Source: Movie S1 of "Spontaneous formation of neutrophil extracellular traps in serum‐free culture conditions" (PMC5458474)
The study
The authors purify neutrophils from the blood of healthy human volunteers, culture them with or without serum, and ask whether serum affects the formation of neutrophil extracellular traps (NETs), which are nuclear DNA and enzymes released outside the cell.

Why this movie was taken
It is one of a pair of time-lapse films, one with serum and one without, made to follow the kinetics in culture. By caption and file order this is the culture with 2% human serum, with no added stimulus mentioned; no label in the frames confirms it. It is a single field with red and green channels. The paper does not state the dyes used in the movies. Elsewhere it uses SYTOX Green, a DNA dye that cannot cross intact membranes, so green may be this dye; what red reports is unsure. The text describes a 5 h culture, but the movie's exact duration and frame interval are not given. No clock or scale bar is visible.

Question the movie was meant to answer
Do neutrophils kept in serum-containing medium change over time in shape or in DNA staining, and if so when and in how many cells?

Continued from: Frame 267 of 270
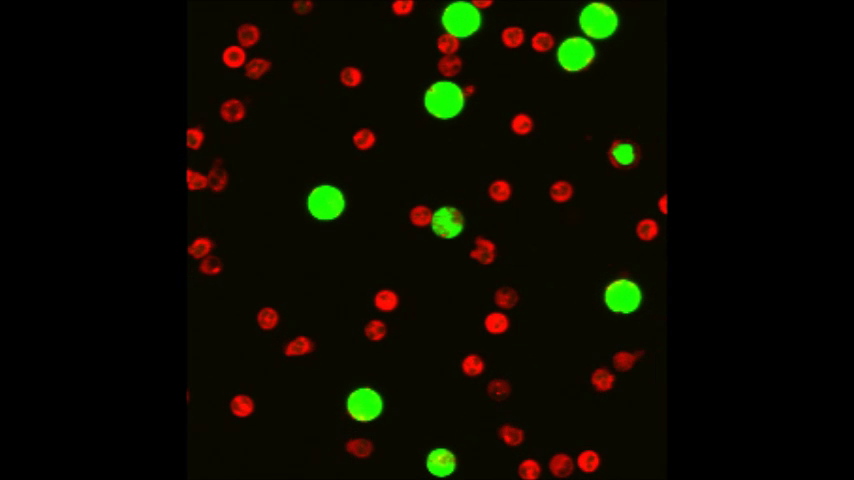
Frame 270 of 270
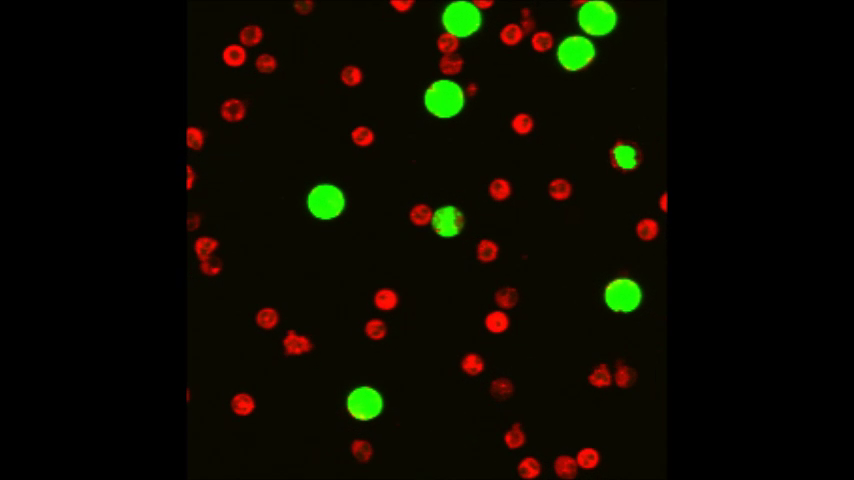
The two newest dead neutrophils are still remodelling their chromatin, while the survivors keep switching shape to the end. In the cell near the right margin the compact DNA becomes notched and slightly larger, perhaps the start of decondensation. In the one beside the round neighbour, patchy DNA stain and marker-rich pockets rearrange, so chromatin and cytoplasm have probably not fully mixed. The carried dead cell leaves the field by frame 269.

Among survivors, the ragged cell near the centre rounds up by frame 270, while one at lower left turns from elongated to ragged. A dim crawler near the left margin spreads into a fan, then heads out of view. All stay dye-negative.

Over the film, ten confirmed cells became or arrived permeable, one at a time rather than in a wave, against about 45 neutrophils at the start. Their chromatin usually swelled to a broad mass, without visible strands. This fits NET-like death stalled before release, but does not prove it; serum's role needs the paired film.

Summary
Neutrophils here either keep switching reversibly between round, ragged and crawling states or die one at a time. At frame 1 about 45 are intact, and many are angular or elongated; by about frame 35–40 most have rounded up, though some crawl to the end.

Nine lose their membrane barrier in this field: at about frames 8, 15, 38, 52, 54, 76, 121, 258 and 261. An already dead tenth drifts in at frame 235. In the best-followed cells, the cell marker fades as the probable DNA dye enters a nucleus that often still looks lobed. The lobes usually merge into a compact sphere. Chromatin then spreads within about six frames of the leak (first, third and ninth cells), in a step some 20 frames later (fourth), or only gradually (second and sixth); the seventh swells while still lobed. Probably the nuclear envelope fails and chromatin decondenses, as in NET formation elsewhere. No extracellular strands or haloes appear, so I read this as NET-like death without visible release, with necrosis not excluded.

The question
Largely answered. Neutrophils do change in both shape and DNA staining. Shape changes early: roughly 70% of outlines are round in the first 20 frames and nearly 90% by frames 35–60, with individual cells reactivating through frame 270. DNA staining affects a minority, starting by frame 8 and continuing sporadically to frame 261. Three cells are positive at frame 40 and nine of roughly 50 at frame 270, an approximate proportion because cells enter and leave. Frames 8–17, 38–46, 52–55, 72–83, 120–127 and 256–267 show the sequence best. In the paired serum-free film, some seven stained areas are present at the start and over thirty by frame 40, and many spread into diffuse haloes. That fits restraint by serum, but one pair of films, with unknown exposure and cells already more spread at the start, cannot prove it. In other work, serum and albumin prevented NET formation after LPS or calcium ionophore but not after PMA (PMC6354573). Real times need a frame interval, and NETs need confirmed markers.

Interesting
1. Dye enters several nuclei before their lobes merge, whereas in PMA-stimulated neutrophils chromatin fills the cell before the plasma membrane ruptures (PMC6138659). Early leak could itself trigger decondensation, perhaps through calcium entry. I am fairly sure of the order in several cells, not of the cause. Permeant and impermeant DNA dyes, a calcium sensor and PAD4 or elastase inhibitors would test it.

2. Swollen DNA masses grow wider than living neighbours yet remain round and sharp-edged, even when crawlers touch them, whereas DNA in the serum-free film spreads into haloes. Serum may hinder the release step as well as the start, or a residual membrane or cortex may hold the chromatin in. I am moderately sure, since bright dye exaggerates size and could hide faint strands. Gentle flow, DNase, membrane labelling and citrullinated-histone staining would help.

3. Chromatin spreads in two ways: in abrupt steps, as at frames 13–14, 42–43 and 72–73, or by slow widening, as in the sixth cell for over 100 frames. Steps may mark nuclear envelope breaks and slow widening an envelope that yields or leaks. I am fairly sure of the two time courses and only guess at the cause. A lamin B label with a permeant DNA dye would decide.

